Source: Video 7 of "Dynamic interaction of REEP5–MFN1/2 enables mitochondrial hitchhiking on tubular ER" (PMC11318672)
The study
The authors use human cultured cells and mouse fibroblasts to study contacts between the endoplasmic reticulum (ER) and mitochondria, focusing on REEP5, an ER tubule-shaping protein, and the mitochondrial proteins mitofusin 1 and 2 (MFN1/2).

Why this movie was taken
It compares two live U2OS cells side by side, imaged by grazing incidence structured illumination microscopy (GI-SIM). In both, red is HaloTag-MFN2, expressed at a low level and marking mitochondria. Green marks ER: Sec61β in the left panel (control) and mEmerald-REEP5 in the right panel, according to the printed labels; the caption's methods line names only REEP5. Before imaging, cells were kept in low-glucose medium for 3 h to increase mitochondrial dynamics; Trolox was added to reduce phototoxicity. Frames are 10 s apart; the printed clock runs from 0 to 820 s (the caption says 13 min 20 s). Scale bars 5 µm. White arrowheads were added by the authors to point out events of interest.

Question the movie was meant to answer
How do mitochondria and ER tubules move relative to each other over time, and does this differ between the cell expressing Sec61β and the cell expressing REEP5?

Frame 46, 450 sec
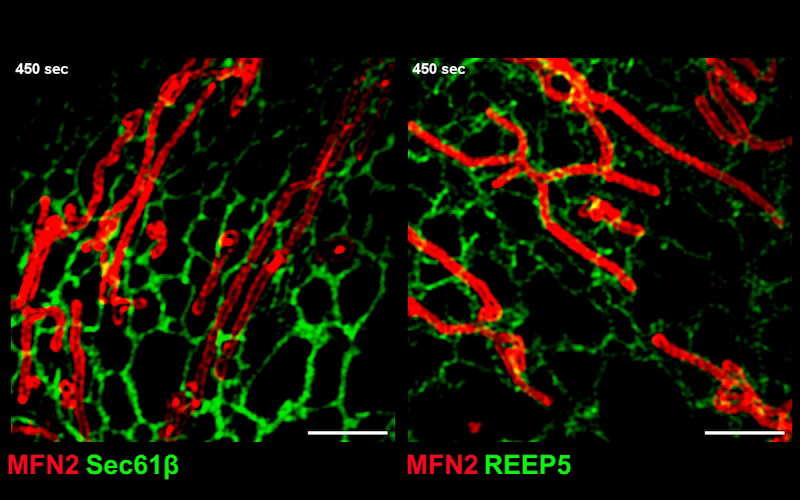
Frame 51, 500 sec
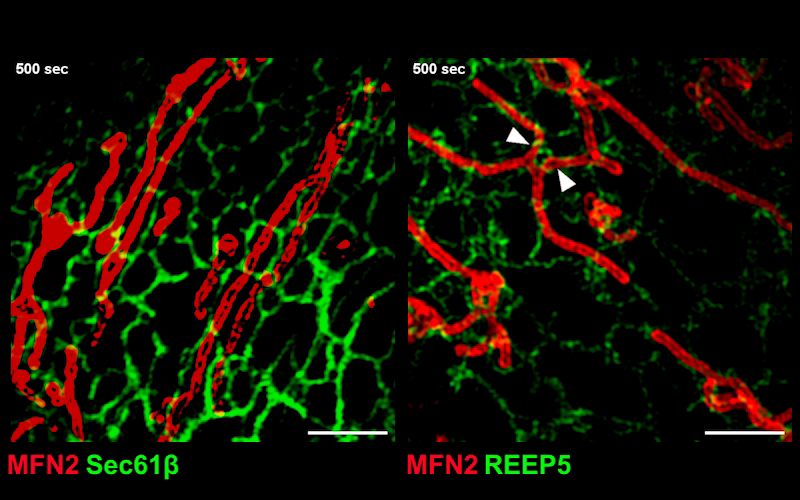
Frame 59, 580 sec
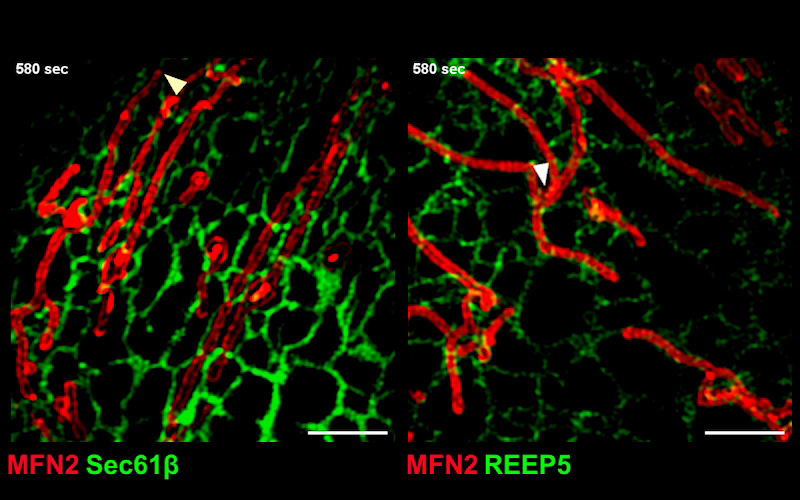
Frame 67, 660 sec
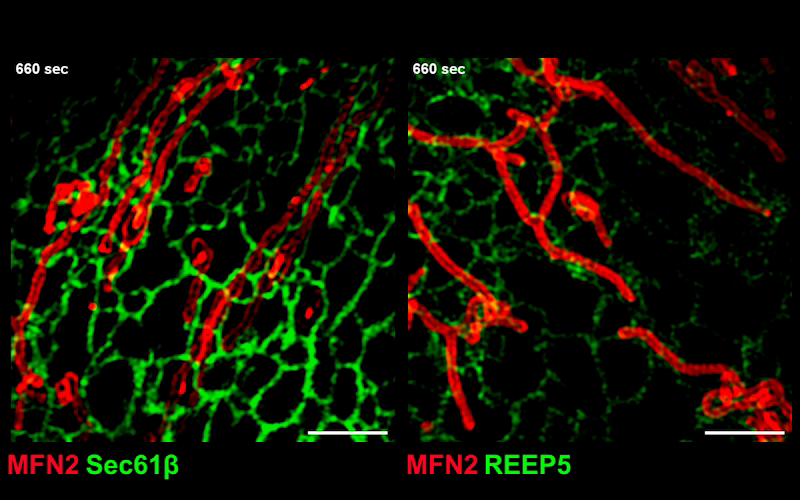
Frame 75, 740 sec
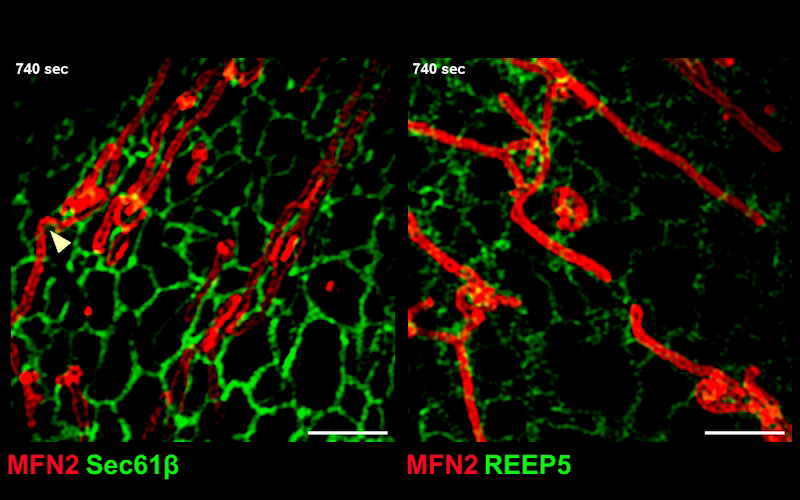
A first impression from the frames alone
A single mitochondrial stem becomes two side-by-side tubes as a junction travels down it. Seen: at 550 to 560 s the stem below the Y looks like one tube. By 580 to 600 s two parallel tubes lie there, joined or touching above and below, with REEP5 at the leading bend. At 630 s they cross above a small eye-shaped loop, and at 650 s they swing wide apart with the lower junction kept. The notes read this as junction sliding of nearly 4 µm. Another inference is lengthwise unzipping of a stem that had been two apposed tubes, or longitudinal splitting of one tube. If a real fused junction slides this far, inner membrane and cristae must reorganize within tens of seconds, which would be notable.

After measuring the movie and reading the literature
A mitochondrial branch point appears to slide
In one event in one living human cell, the point where one mitochondrial tube meets another appears to move about 4 micrometres along it in about 50 seconds and then partly back, but the movie cannot show whether the tubes are fused there or only touching.

Mitochondrial branch points are usually thought to change by fusion or division. Here, in one event in one cell, a branch point appears to travel. What the movie cannot test comes first: there is no matrix or inner-membrane marker, no depth and no perturbation, so fusion, cristae rearrangement and the force are unknown.

What is seen. One stem hangs below a Y at 560-580 s. A crossbar appears at 590 s, two parallel tubes at 600 s, an eye-shaped loop at 610-630 s, and widely separated tubes still joined below at 650-660 s. Panel drift is mostly small and no frames repeat.

Which geometry fits. The stem was 10-12 px wide where visible apposed pairs were 19 px; each daughter was as wide as the stem. Its signal relative to a neighbour was 1.2-1.4, against 2.4-3.0 for the later pair. This argues against unzipping and splitting. From 560 to 610 s the stem beyond the junction lost 4.95 µm and the right-hand tube gained 4.27 µm, as sliding predicts. A junction of this form was visible in sampled frames for about six minutes beforehand.

What speaks against it. More than half of the advance, 2.3 µm, lies in one unseen 10 s gap, and so does most of the first return step. Return lengths balance poorly (+2.2 and -1.0 µm), and the re-merged stem is brighter and later wider than before. Another branch in the same cell moves in a similar way but shows a free tip beyond the crossing, so look-alike overlays occur. A docked tip or a release and re-attachment is therefore possible.

ER. REEP5 was high at the junction during the advance, but a control showed that the elbow ahead was already ER-rich, that the value depends on where the junction is picked, and that ER stayed at the elbow after the junction left. ER pulling is not shown.

Repeats and print. None of three other movies shows it clearly; two are too coarse. Fig. 3 and the text report co-movement, not junction sliding; Fig. S1D shows that MFN2 dose changes mitochondrial form. Branch point sliding is already reported in a trypanosomatid.

Verdict: the shape change is real; a travelling attachment is the best reading at about 70%, and a fused sliding junction remains unproven. It is one mammalian example of a known behaviour.

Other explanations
1. Docked, unfused tip or hook dragged along the stem, or a tube crossing at another depth: about 40% (a docked tip overlaps with 'travel of an attachment'). For: a look-alike branch in the same cell has a free tip past the crossing (frames 45-47), and the upper-left tube changes partner between 590 and 600 s. Against: long persistence.
2. Release and re-attachment, or fission and new tip-to-side fusion, inside a 10 s gap: about 20% for at least one of the two largest steps. Against: smaller same-direction steps of 0.77-0.82 µm on either side.
3. Unzipping of two tubes already paired in the stem: about 7%. Against: 10-12 px versus 19 px for visible pairs; signal 1.3 versus 2.3-3.0. Vertical stacking is not firmly excluded because display scaling is unknown, though frames 59-60 stem cuts have no pixels above 250.
4. Longitudinal splitting: about 3%. Daughters have full width and signal.
5. Drift, repeated frames or scaling: under 2%.

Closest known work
Nearest: PMC6310254 (opened), live Crithidia fasciculata: branch points 'observed to migrate along tubules', branch point sliding 2.8 events per 30 min. Same: the junction moves along a tube. Different: parasite matrix marker, no ER channel. Left as new: one mammalian example with tube widths and lengths measured.
PMC11318672, source (opened): REEP5-MFN hitchhiking; junction sliding not described.
PMC7478960 (opened): KIF5B-driven tubulation at ER contacts; a free tip extends and fuses, not a sliding junction.
PMC3486901 (opened): mammalian networks are built of three-way nodes from tip-to-side fusion, and overlays can mimic nodes; no sliding in the passages read.
Sliding in budding yeast is remembered only; not found in search. Absence of a mammalian report is from 10 searches, not a full survey.

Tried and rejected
Unzipping, by width against visible pairs: not supported. Integrated signal as a stand-alone proof: rejected because of saturation. ER enrichment as evidence of pulling: dropped after the control showed the destination was already ER-rich and the percentile depends on the pick. Upper-left branch as a second sliding event: rejected as ambiguous because of its free tip. V14 and V10 as repeats: too coarse. Frame 65 ratio: arrowhead.

